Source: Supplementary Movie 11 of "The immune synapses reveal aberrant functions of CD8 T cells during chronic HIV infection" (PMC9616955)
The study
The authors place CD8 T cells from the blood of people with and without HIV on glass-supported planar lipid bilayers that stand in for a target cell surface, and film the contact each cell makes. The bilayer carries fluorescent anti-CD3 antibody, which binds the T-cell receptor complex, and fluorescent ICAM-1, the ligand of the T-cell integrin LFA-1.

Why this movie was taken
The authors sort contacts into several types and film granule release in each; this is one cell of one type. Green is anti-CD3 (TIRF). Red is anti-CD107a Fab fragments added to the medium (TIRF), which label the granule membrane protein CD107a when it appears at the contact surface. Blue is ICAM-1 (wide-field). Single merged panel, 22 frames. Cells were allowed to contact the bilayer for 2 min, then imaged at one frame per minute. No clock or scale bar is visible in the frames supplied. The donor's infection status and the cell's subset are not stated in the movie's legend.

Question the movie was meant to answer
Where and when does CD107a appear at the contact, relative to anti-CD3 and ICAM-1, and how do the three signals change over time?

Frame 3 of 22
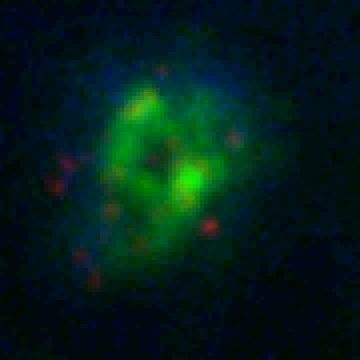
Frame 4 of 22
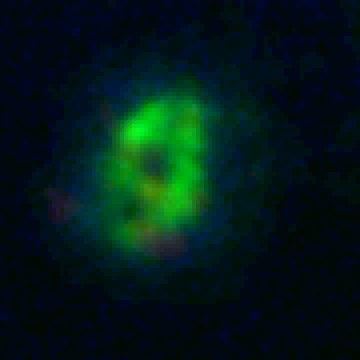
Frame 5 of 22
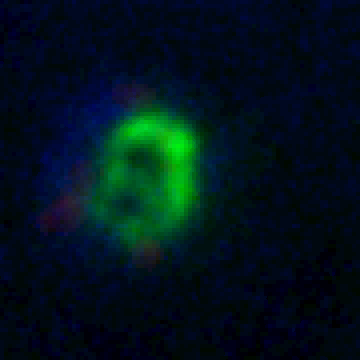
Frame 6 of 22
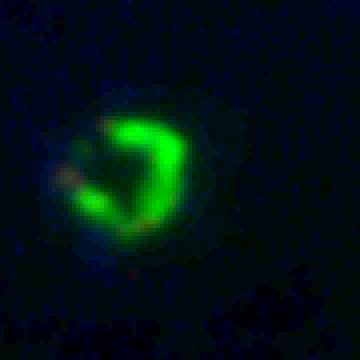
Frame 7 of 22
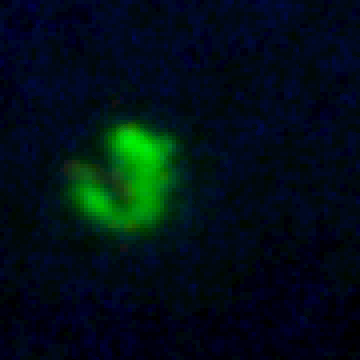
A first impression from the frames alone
The cell loses integrin adhesion before its receptors compact, and from the side where its receptor arc is strongest. Seen: a faint closed ICAM-1 ring (frame 4) becomes a crescent on the flank opposite the strong anti-CD3 arc (frame 5), then faint remnants (frame 6), then near background (frame 7). Anti-CD3 persists and only becomes a compact mass by frame 10. Established: strong receptor signalling normally promotes LFA-1 adhesion, so losing ICAM-1 while receptors stay densely engaged is not the simple expectation. Inference: dense receptor contacts may displace or locally switch off LFA-1, or edge retraction may release it first where the arc contracts. The sequence is clear; the cause is not.

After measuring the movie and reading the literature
Immune cell drops adhesion ring while contact shrinks
In the one cell filmed, the adhesion ring becomes lopsided and vanishes within about two minutes while its receptor patch shrinks, a fading the authors already report for this type of contact.

What came out against the reading first. The first reader proposed that this CD8 T cell loses integrin adhesion before its receptors compact, and from the side of its strongest receptor arc. The order fails in the one cell available. The CD3 outline shrinks from 21.1k pixels (frame 3) to 12.9k (frame 5) while summed ICAM-1 is flat, and reaches plateau at frame 6 (8.9k), just as ICAM-1 collapses. A higher threshold shows no lasting shrinkage, and ICAM-1 had halved between frames 2 and 3 while CD3 was still spreading. Only filling of the hollow arc, frames 8-10, comes clearly later.

The side is seen in 2 of 5 ring frames, 5 and 6. The sector anticorrelation was the lowest of 24 rotations under one footprint definition, but 0 of 6 frames pass under a second, and 4 of 29 frames pass in Movie 9, a cell that keeps its ring. What stands out is displacement: the two centroids lie 0.88-1.15 footprint radii apart in frames 5-6.

The loss itself is real in 1 of 1 cell. ICAM-1 falls 549, 253, 244, 252, 24, 0 (thousand display units, frames 2-7). Movie 12 shows the same blue plane with no green. Background does not fall and edges stay sharp. None of 3 other TIRF cells (Movies 9, 13, 15), all contact types expected to keep ICAM-1, loses it. The other focal cell opened, Movie 3, has no visible ring.

The cause is untested. Retraction fits the 72-pixel eastern withdrawal and kinapse-like layout, but edge withdrawal does not predict ICAM-1 loss by sector (r 0.06, frames 4-6). Displacement by dense CD3 fits frames 4-5 (r -0.86) but not consistently the main collapse, frames 5-6 (+0.47 with CD3 before, -0.38 after), nor Movie 9. Drift is undecided. Separating these needs membrane-contact imaging and faster sampling.

The paper already reports the core. Its text calls early ICAM-1 in focal cells 'weak and transient'. Supplementary Fig. 1 plots ICAM-1-positive focal cells falling to near zero with adhesion near 100%, and Supplementary Fig. 3 shows focal cells lowest in ICAM-1 at 10 minutes. Fig. 6b,f shows the end state. PMC7049817 reports that LFA-1/ICAM-1 need not sustain an established synapse, so receptor contact without an ICAM-1 ring is not paradoxical. What is left as undescribed is a lopsided course in two frames of one cell. Low interest.

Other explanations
1. Dense CD3 contacts displace or switch off LFA-1 (first reader): about 25%. For: f4-f5 ICAM-1 loss is greatest in sectors rich in CD3 afterwards (r -0.86, rank 0.04; CD3 before -0.73, rank 0.08), and over f4-f6 with CD3 before r -0.54, rank 0.04; ICAM-1 under bright CD3 falls below surroundings, display ratio 1.14 f5, 0.48 f6, 0.24 f8. Against: the main collapse, f5-f6, reverses for CD3 before (r +0.47, rank 0.96) and is weak for CD3 after (-0.38, rank 0.04); Movie 9 keeps a wide ring around dense CD3 for 29 frames. About ten such correlations were run, without correction.
2. Weak or low-avidity LFA-1 lets go first and the contact then collapses: about 25%. For: ICAM-1 halves f2-f3 before CD3 shrinks; the paper links poor rings to low LFA-1. Against: ICAM-1 sum flat f3-f5 while the CD3 outline shrinks 39%. LFA-1 is not imaged.
3. Bleaching or refocusing: under 3%. Background does not fall, loss is local.
4. Colour mixing or codec: under 1%.
Mechanisms 1, 2 and retraction are not separable at 1-min sampling; these are judgements.

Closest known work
Nearest, opened: PMC9616955 (source). Same: transient ICAM-1 at focal contacts with adhesion kept. Left over: the lopsided, minute-by-minute course in one cell.
PMC7049817 (opened in passages): the integrin ring fluctuates, synapses break symmetry, and LFA-1/ICAM-1 is not needed to maintain the synapse but may be needed to polarise. Differs: no change in total ICAM-1 with symmetry breaking, and no focal CD8 contacts in the passages read.
PMC7177831 (opened in passages): mouse cytotoxic T cells on bilayers with varied anti-CD3 and constant ICAM; no ring loss in the passages read.
PMC10776856 (abstract; search words gave no match): LFA-1 activation scales with TCR stimulation.
PMC5775504 (abstract only): durable T-cell interaction without a stable synapse.
Ref. 20 of the source was not identified or read.

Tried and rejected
Colour mixing (Movie 12), bleaching, blue saturation, duplicate frames and defocus: none explains the loss. 'ICAM-1 before compaction': outline shrinkage does not lag at Otsu or 25% thresholds; the 50% threshold shows no lasting fall; only hole closure lags. Sided antiphase: frames chosen after seeing the movie, fails a second footprint definition, and passes in some frames of a ring-keeping cell. Edge withdrawal predicting ICAM-1 loss: not supported. CD3 density predicting loss: supported f4-f5, not consistently f5-f6. Drift registration: uninformative. Depth of ICAM-1 depletion under CD3 is unreliable in display-scaled data.

